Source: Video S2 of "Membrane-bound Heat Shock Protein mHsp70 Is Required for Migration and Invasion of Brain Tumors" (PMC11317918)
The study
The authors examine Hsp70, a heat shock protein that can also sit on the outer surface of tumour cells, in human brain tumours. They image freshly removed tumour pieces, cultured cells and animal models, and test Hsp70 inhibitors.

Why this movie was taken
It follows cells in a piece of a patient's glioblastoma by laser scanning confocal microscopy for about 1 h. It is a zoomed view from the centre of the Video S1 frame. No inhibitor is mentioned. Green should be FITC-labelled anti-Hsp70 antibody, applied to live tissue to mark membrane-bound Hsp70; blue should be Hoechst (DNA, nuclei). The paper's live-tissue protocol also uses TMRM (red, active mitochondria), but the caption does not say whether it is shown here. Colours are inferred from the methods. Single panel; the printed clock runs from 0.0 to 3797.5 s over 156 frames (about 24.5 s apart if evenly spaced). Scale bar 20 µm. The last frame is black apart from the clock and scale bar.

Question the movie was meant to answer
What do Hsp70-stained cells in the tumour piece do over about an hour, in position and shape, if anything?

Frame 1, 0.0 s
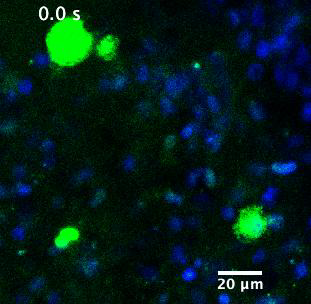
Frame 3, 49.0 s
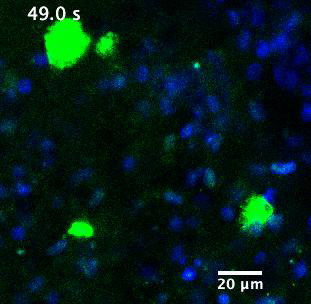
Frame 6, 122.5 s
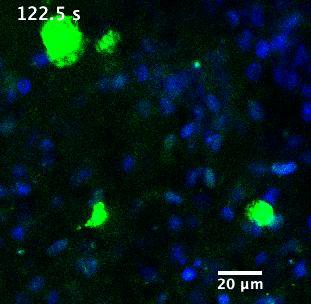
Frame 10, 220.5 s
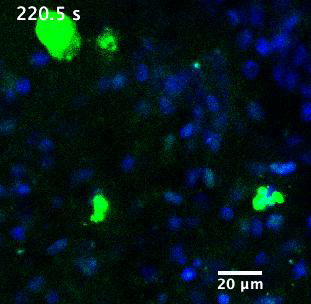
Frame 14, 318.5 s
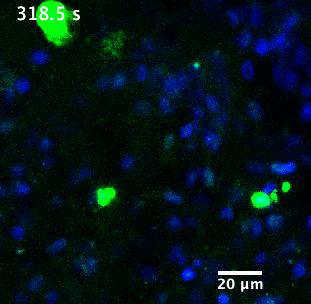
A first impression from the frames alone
Hsp70-labelled cells move at leukocyte-like speeds with amoeboid shape changes. The cells advance several µm/min. The compact cell covers about 34 µm in 416 s, and short bursts are faster. They extend a front, squeeze between nuclei, retract a rear and reverse. According to the sources cited in the notes, more than 20 µm per hour counts as a high-speed burst for glioblastoma cells in patient slices (PMC6301947), whereas T cells average about 7 µm/min in microchannels (PMC6510777). The labelled cells may therefore be immune cells that carry Hsp70 or have bound or taken up antibody. Otherwise they are unusually fast amoeboid tumour cells. Either answer changes how the label is interpreted, and cell identity is not shown here.

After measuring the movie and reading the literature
One of four labelled cells moves leukocyte-fast
In a fresh piece of human brain tumour, four of four brightly Hsp70-labelled cells crawl while their neighbours stay almost still, but only one of the four matches the average speed published for T cells in human tumours, and no test here shows whether any of them is an immune cell or a tumour cell.

No lineage test can be run on this movie, so identity stays open. What can be tested is movement.

Four of four bright cells in the field move. The compact cell covers 32.3 µm in 416.5 s, within about 5% of the first reader's figure, and averages 4.24 µm/min. The ragged, large and faint cells average 2.04, 1.66 and 1.57 µm/min, while 61 neighbouring nuclei are displaced by 4.5 µm at most in 41 min. My positions coincide with the authors' overlaid tracks for all four. One cell, the ragged one, goes out and comes back.

"Leukocyte-like" holds in mean speed for one cell of four. Antibody-labelled CD8 T cells in human tumour slices have median mean speeds of 3.27-6.53 µm/min. The other three are slower, none of the four reaches the 7 µm/min of T cells in microchannels, and the large cell is about 22 µm across at first. On the other side, all four exceed the 20 µm/h that marks high-speed peaks of glioblastoma cells in slices: at about 13-min sampling they travel 67-165 µm/h. Yet the paper's own explant cells have maximum speeds up to about 175 µm/h, so speed alone does not separate the readings, and comparing µm/min with µm/h overstates the gap because short sampling lengthens paths.

Shape change is seen: the compact cell becomes a chain of beads that travel together. Whether these are lobes in a thin section or vesicles is untested. Squeezing between nuclei was not measured. Saturation and strong fading make the falling label area useless as evidence of contraction.

Two results limit any link between label and movement. In S1 at least five green objects stay within about 5 µm for the whole hour. And although all three moving nuclei among 76 tracks lay under green, that search missed the compact cell, so unlabelled movers are not excluded.

The paper uses these movies as support for tumour cell motility. I saw no leukocyte marker or Fc block for live tissue, and no discussion of immune cells in the parts read. Supplementary Fig S6, which plots such tracks, could be read only as a legend. S1 is the same recording and S3 too coarse, so there is no repeat.

My estimate is about even odds that the compact cell is a leukocyte and about one in four that all four are. Live CD45, CD3 and CD11b labelling with an isotype-FITC control, then genotyping of tracked cells, would decide. This is a fair caution about the label, not a new behaviour.

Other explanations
1) Fast amoeboid glioblastoma cells with membrane Hsp70 (authors' reading), about 35% for the compact cell and more for the other three. For: overlap with Fig 2B; Hsp70/nestin and Hsp70/SOX2 double-positive cells in fixed sections. Against: all 4 of 4 exceed the 20 µm/h high-speed threshold for GBM cells in slices by 3-8 fold at about 13-min sampling, though that threshold marks peaks and is not a ceiling; the fixed-section markers were not measured on these cells.
2) A mixture (compact leukocyte, large tumour cell or macrophage); overlaps both readings and suits the differing sizes and speeds. About 35% for the set.
3) Internalised label or engulfed debris in either cell type; concerns the label, untested. Beads fit, but a thin section through a contorted cell also gives separate pieces.
4) Drift, flow or passive debris: disfavoured strongly; nuclei move at most 4.5 µm, directions differ, the ragged cell reverses, and 3 of 4 have a co-moving nucleus for part of the movie.
5) Wrong scale: Methods name a 63x lens, but the frame is about 460 µm wide; a 63x frame (about 185 µm, general knowledge) would make the 6.1 µm nuclei about 2.5 µm, so the printed bar is more plausible. If the bar were wrong, all speeds would fall about 2.5 fold.
6) Clock: S1 prints 25.456 s per frame, S2 24.5 s; 4% effect.

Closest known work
Nearest: PMC11317918 (source, opened), which reports the motility itself. Nearest outside it: PMC4600956 (opened), antibody-labelled resident CD8 T cells in fresh human lung and ovarian tumour slices at 3.27-6.53 µm/min; same type of assay, known identity, other tumours; only 1 of my 4 cells falls in that range. PMC6301947 (opened): GBM cells in patient slices, pause-and-burst, peaks above 20 µm/h called high-speed; slower, tumour identity by retroviral label. PMC6510777 (opened): mouse T cells about 7 µm/min in microchannels; 0 of 4 reach that mean. PMC12367852 (opened): mHsp70 and motility in primary GBM cultures. PMC3531343 and PMC9324761: abstracts only, leads. Left as new: only the minute-scale speed measurement and the question it raises about identity; no new behaviour.

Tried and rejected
Connected-component tracking lost the compact cell at frame 28; replaced by a window centroid. Area as shape measure rejected (bleaching, saturation). Neutrophil nuclear lobes as the beads: not supported, blue inside the compact cell p90 47-80 against ring p90 38-91; absence of a nucleus is not proved either. Single-step bursts rejected. Claim that all moving nuclei are green: dropped, since the nuclear search missed 1 of 4 known movers. Recalled poor binding of clone SPA-810 to viable cells: one search found no test, not used. Surface Hsp70 on leukocytes: search not decisive.

